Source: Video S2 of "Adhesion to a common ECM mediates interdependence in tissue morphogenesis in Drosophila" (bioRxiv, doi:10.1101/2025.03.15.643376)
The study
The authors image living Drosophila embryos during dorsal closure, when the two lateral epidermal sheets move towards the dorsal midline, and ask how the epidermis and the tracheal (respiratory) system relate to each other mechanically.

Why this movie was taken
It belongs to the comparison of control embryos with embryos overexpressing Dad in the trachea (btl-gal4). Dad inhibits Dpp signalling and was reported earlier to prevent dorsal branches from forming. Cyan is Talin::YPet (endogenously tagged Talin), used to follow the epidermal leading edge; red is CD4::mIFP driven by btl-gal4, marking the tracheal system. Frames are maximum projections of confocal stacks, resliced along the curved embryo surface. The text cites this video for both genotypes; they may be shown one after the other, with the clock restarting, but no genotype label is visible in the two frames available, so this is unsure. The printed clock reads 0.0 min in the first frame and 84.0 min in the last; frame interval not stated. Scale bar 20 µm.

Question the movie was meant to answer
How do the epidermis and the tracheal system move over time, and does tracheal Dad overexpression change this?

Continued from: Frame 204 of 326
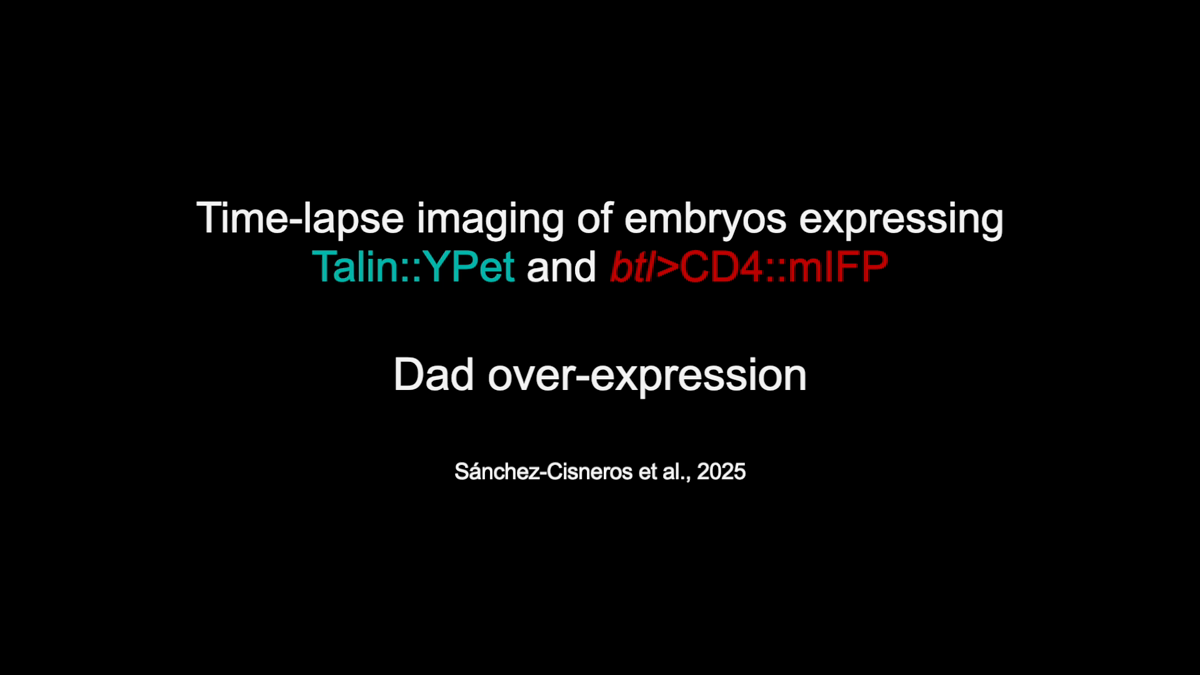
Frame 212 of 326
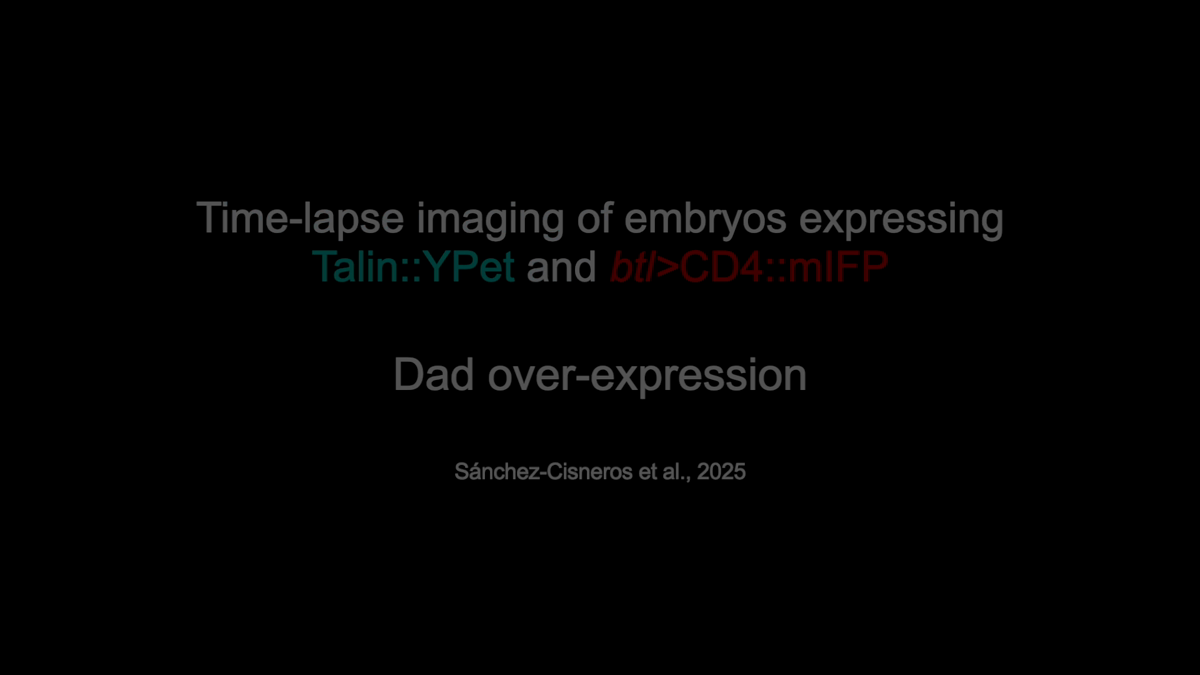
The Dad embryo has not yet appeared; only its title is fading out, so neither the epidermis nor the trachea gives new evidence, and the dimming says nothing about either reporter's expression.

When the tissue appears, the first check is whether the tracheal cells have lost their dorsal branches, since that shows whether Dad blocked Dpp signalling strongly enough for the comparison to be fair. The second is whether the probable dorsal trunk still shifts toward the midline as the Talin-marked edges converge. A shift without branches would suggest that the trunk is linked to the epidermis or surrounding tissue by other attachments, whereas a still trunk would suggest that the branches normally transmit the pull. One embryo per genotype can illustrate either outcome but cannot establish it.

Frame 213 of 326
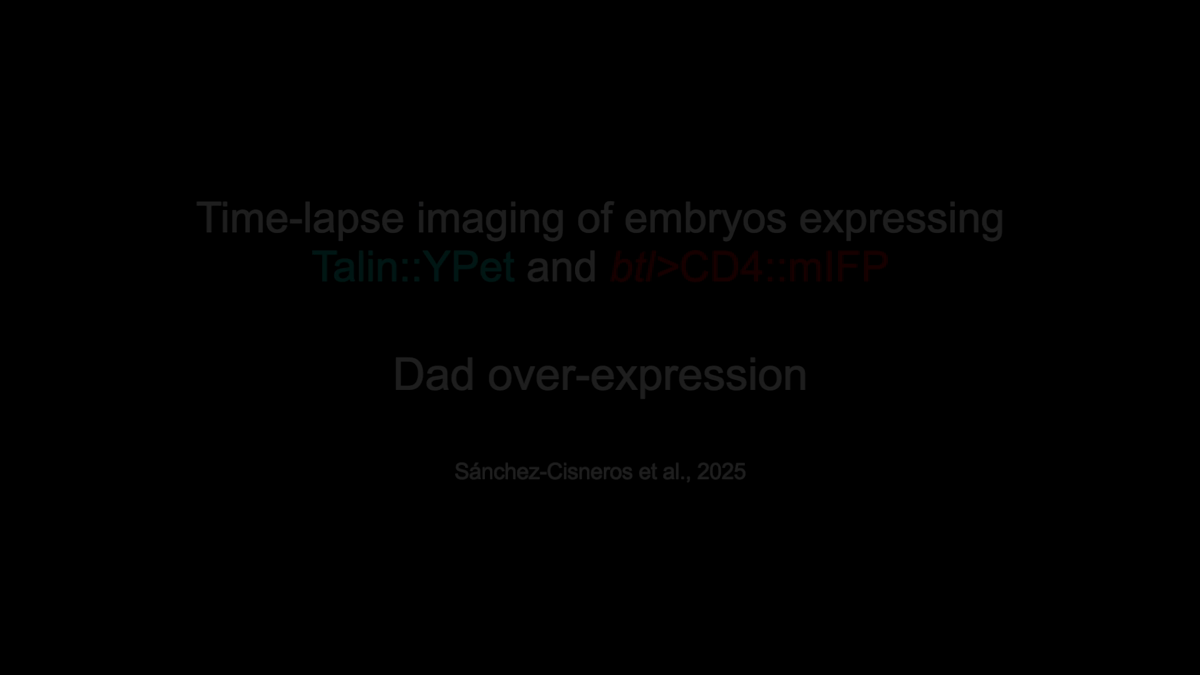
The Dad embryo is still not visible, only the last of its fading title, so neither the epidermis nor the tracheal system gives new evidence here. The effect of blocking Dpp signalling in the trachea, both on its branches and on closure, remains untested in this movie.

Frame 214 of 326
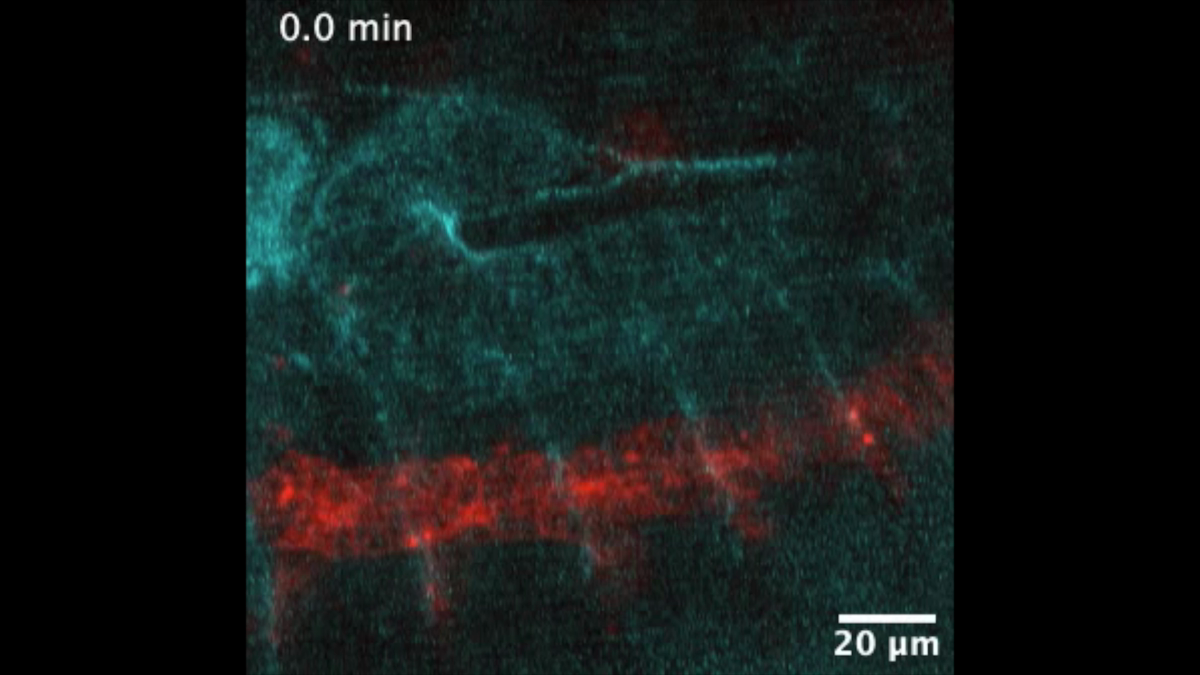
The Dad embryo is partway through closure, and its tracheal system has lost its dorsal branches on the visible flank. The btl-driven membrane marker shows a thick, continuous dorsal trunk with short segmental extensions running ventrally, probably transverse connectives. No comparable branches rise toward the midline, and only faint specks lie dorsal to the trunk. Blocking Dpp signalling in the trachea has therefore probably worked, passing the first check. From other work, cells that fail to take dorsal branch fate can join other branches, which might contribute to the broad trunk.

Talin marks a seam about 30 µm long that forks into an opening roughly 20 µm wide where both edges can be followed, so some zippering has occurred without these branches. The near edge runs from the fork toward a bright, sharp kink. The dark band beneath it may be a tissue fold or tissue outside the projection, but one time point cannot tie that to Dad. Roughly 40–55 µm of epidermis without visible branches separates edge or seam from trunk, so trunk movement can now be tested in their absence.

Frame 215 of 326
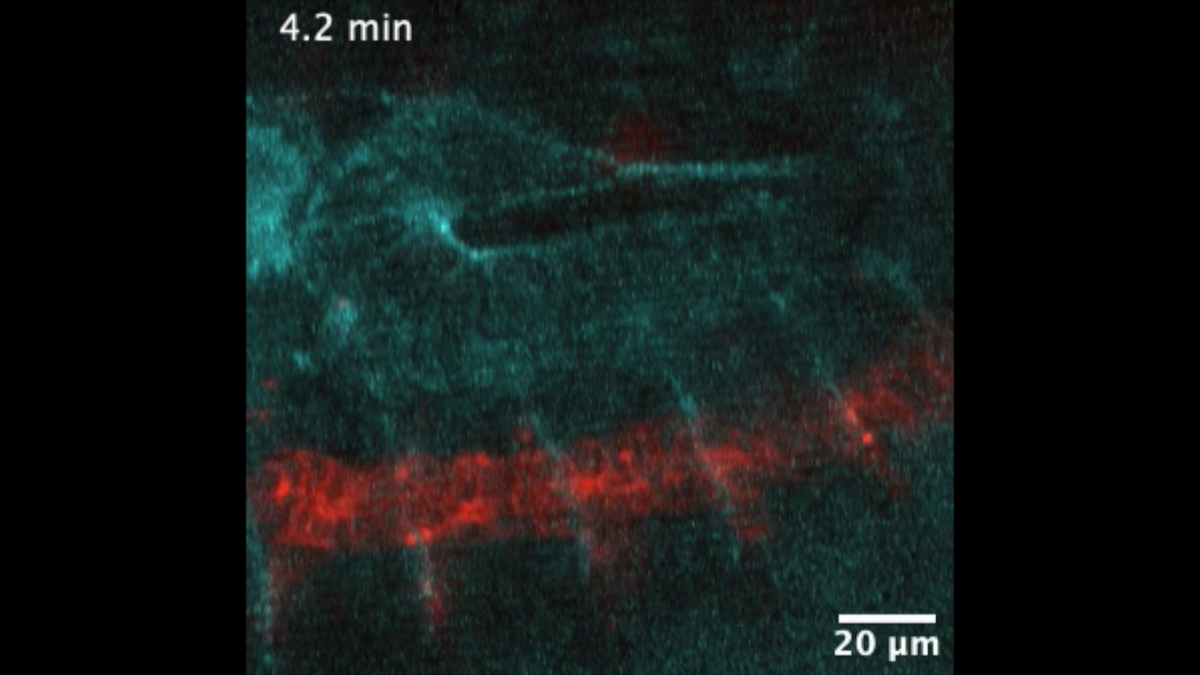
The Dad embryo is still closing, slowly over these 4.2 minutes. The Talin-marked canthus zippered only about 3–4 µm into the opening, while the kink barely moved, so zippering continues without visible dorsal branches. The control's zippering also varied in rate, so one slow interval does not show that Dad slows closure.

The trunk shifted dorsally by about 1 µm at most, too little to test whether it follows the epidermis, which itself hardly advanced. A small btl-positive spot at the trunk's dorsal margin seems to have moved about 5 µm, along the margin and slightly off it, against the trunk's own slight drift. It is therefore more likely a detached, mobile spot than a residual outgrowth, and it has not formed a branch. Faint btl-positive specks farther dorsally also moved, not all in one direction, so they do not report trunk motion.

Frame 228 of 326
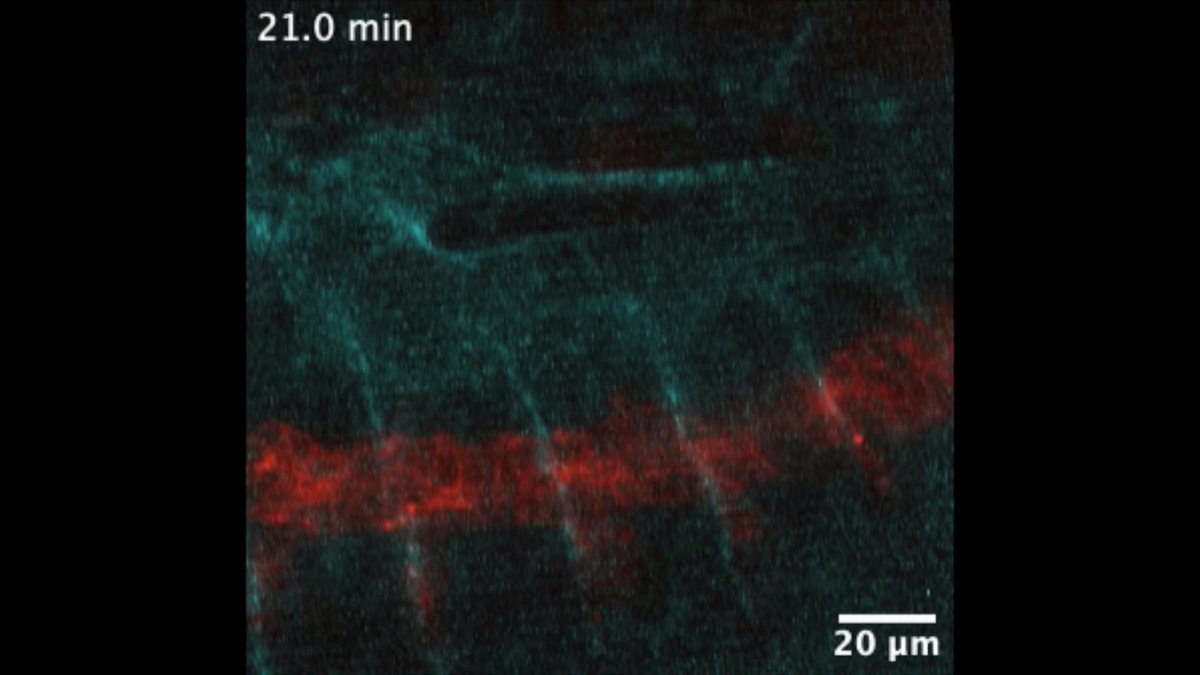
The Dad embryo is now zippering clearly, without visible dorsal branches. The canthus advanced roughly 15–20 µm after allowing for slight drift along the body axis, fastest around 8–13 min, and the flank edges converged into a longer seam. Branches are therefore not needed for zippering in this embryo, though its rate cannot be compared with the control's without matching stage. The dark band stays beside the seam as the canthus passes, which supports a fold.

The trunk moved dorsally without branches: by about 3–5 µm beside the opening, 1–2 µm beside the older seam and hardly at all farthest from the opening. Meanwhile the seam shifted slightly the other way, so seam and trunk drew closer; a simple roll or drift of the embryo would have carried both the same way. Other attachments to the epidermis could transmit the movement.

The btl-positive spot has not become a branch: specks gathered near the trunk margin, moved along it, then dispersed, more like mobile cells or debris. Sharper Talin stripes may reflect strengthening muscle attachments or a change in projected depth.

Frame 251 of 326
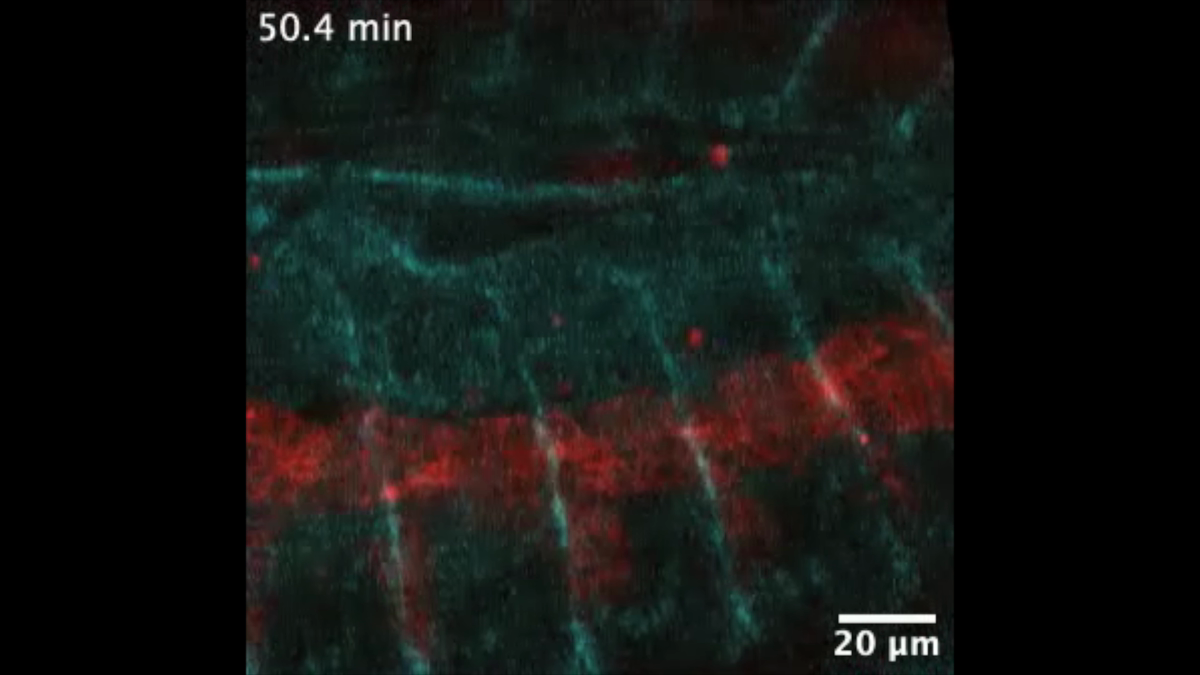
The Dad embryo has now sealed its epidermis across the visible field, still without dorsal branches. The two flank edges flanking the fork met stepwise, and by about 46 min Talin marks a nearly continuous seam. Zippering therefore reached completion here without branches, though tissue outside the view may remain open. The bright kink persists after the edges have met, so it more likely belongs to a fold than to a free leading edge. The dark band beside it has shortened, perhaps as that fold smooths out.

The dorsal trunk rose by about 4–6 µm beneath the newer seam, mostly after 30 min, by about 2 µm beneath the older seam, and not at all farthest along. Its advance is thus greatest where the epidermis was still closing, as expected if the two are coupled without dorsal branches. The seam bowed slightly toward the trunk, so the two drew closer by roughly 5–10 µm; simple embryo drift does not explain this. Epidermal shortening transmitted through other attachments could.

New rounded btl-positive spots stay detached and shift irregularly, resembling mobile cells or debris rather than branch tips.

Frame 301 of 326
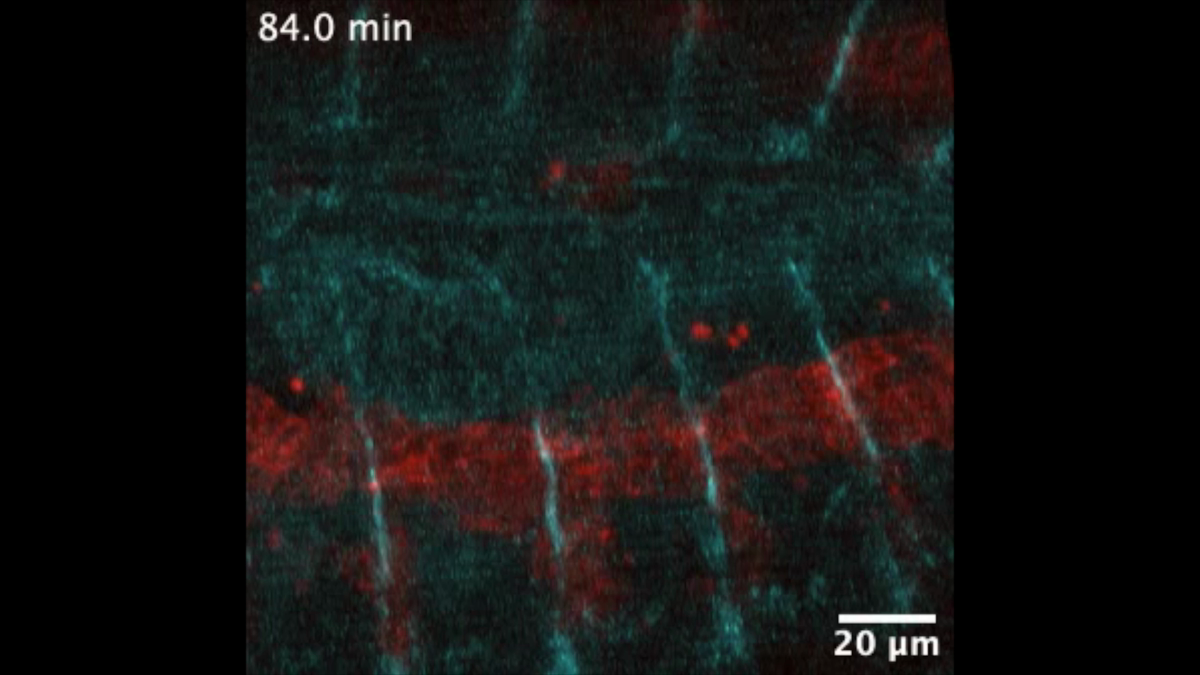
The Dad embryo has stayed closed, and the sealed epidermis is now remodelling its midline. Talin at the seam fades gradually, from a bright line to a trace by 84 min, which fits dismantling of the leading-edge adhesions once the sheets have joined. Bleaching alone would not explain it, because Talin stripes brighten on both flanks meanwhile, probably as muscle attachments mature, although a depth change could contribute. The dark fold flattens and its bright kink weakens.

No dorsal branches appear even this late, so their absence is not mere delay. The trunk's advance has largely ended with closure: one end rises another 2–3 µm, the middle stays put and the other end sinks about 2 µm. The seam shifts about 6 µm toward the visible trunk as the opposite flank comes further into view, so some embryo roll probably accompanies this late phase. A small btl-positive bump stays where a Talin stripe crosses the trunk's dorsal margin, perhaps a trunk cell reaching toward a muscle attachment site.

One btl-positive spot seems to travel about 30 µm along the midline, unlike the surrounding stripes, perhaps inside a migrating hemocyte. The final 84.0 min image is held, so it does not show arrest.

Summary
Dorsal closure joins the two lateral epidermal sheets over the amnioserosa. In other work amnioserosa contraction pulls the sheets dorsally and canthal zippering joins them. In the control embryo, the Talin-marked opening narrowed from about 35 µm at 0 min to 9 µm at 50 min. Zippering came from both canthi, at a varying rate but without stopping. The nearer leading edge advanced about 15 µm, the probable dorsal trunk beside it 16–18 µm, and the dorsal branch tips a little over 20 µm; the opposite flank's tips also advanced. The sequence ended before sealing.

In the Dad embryo (clock restarted), trunk and ventral extensions were present, but no dorsal branch formed in 84 min, as expected if tracheal Dpp signalling is blocked. Its already partly closed epidermis zippered fastest around 8–13 min and looked nearly sealed by 46 min. Seam Talin then faded while segmental stripes sharpened, probably as muscle attachments matured. The trunk rose by about 8–15 µm beside the closing region, about 4 µm beneath the older seam and not at all farthest from it, mostly before the epidermis sealed.

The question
Largely answered for these embryos. In the control, epidermis, trunk and branches move dorsally together (frames 51–151), and the trunk's advance is close to the edge's; tips gain several micrometres more, so branches also lengthen. Dad removes visible branches (frames 214–301), yet the epidermis still seals across the view (frame 251) and the trunk still moves dorsally, most where the epidermis is closing (frames 214–251). Dorsal branches are therefore not essential for closure or trunk displacement here, and another link between trunk and epidermis is likely. The movie does not show which tissue pulls. Whether Dad changes the speed or full extent of either movement cannot be judged from one embryo each, starting at different stages and with some late embryo roll.

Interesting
1. Beside the control's already closed seam, the probable trunk still rose about 9–11 µm, and one branch tip there more than 20 µm. The epidermis behind the seam may keep shortening and carry the trunk, while tips crawl in addition. Moderately sure, since tips are faint. Cutting single stalks, or points where trunk and Talin stripes meet, by laser with epidermal cell outlines labelled would separate these.

2. A kinked crease lay beside the Dad embryo's seam, outlasted edge meeting, then flattened. Loss of branches might leave epidermal tension uneven, but the fold could be stage-related or incidental. I have low confidence in a Dad effect. Scoring stage-matched embryos in cross-section and measuring recoil after laser cuts would test it.

3. Detached, rounded btl-positive spots appeared dorsal to the Dad trunk, and one seemed to travel along the midline. They may be remains of tracheal cells that failed to become branches, some carried by hemocytes. Low confidence, since the control also has several isolated spots. A caspase reporter, a hemocyte marker and blocking apoptosis with p35 would test this.

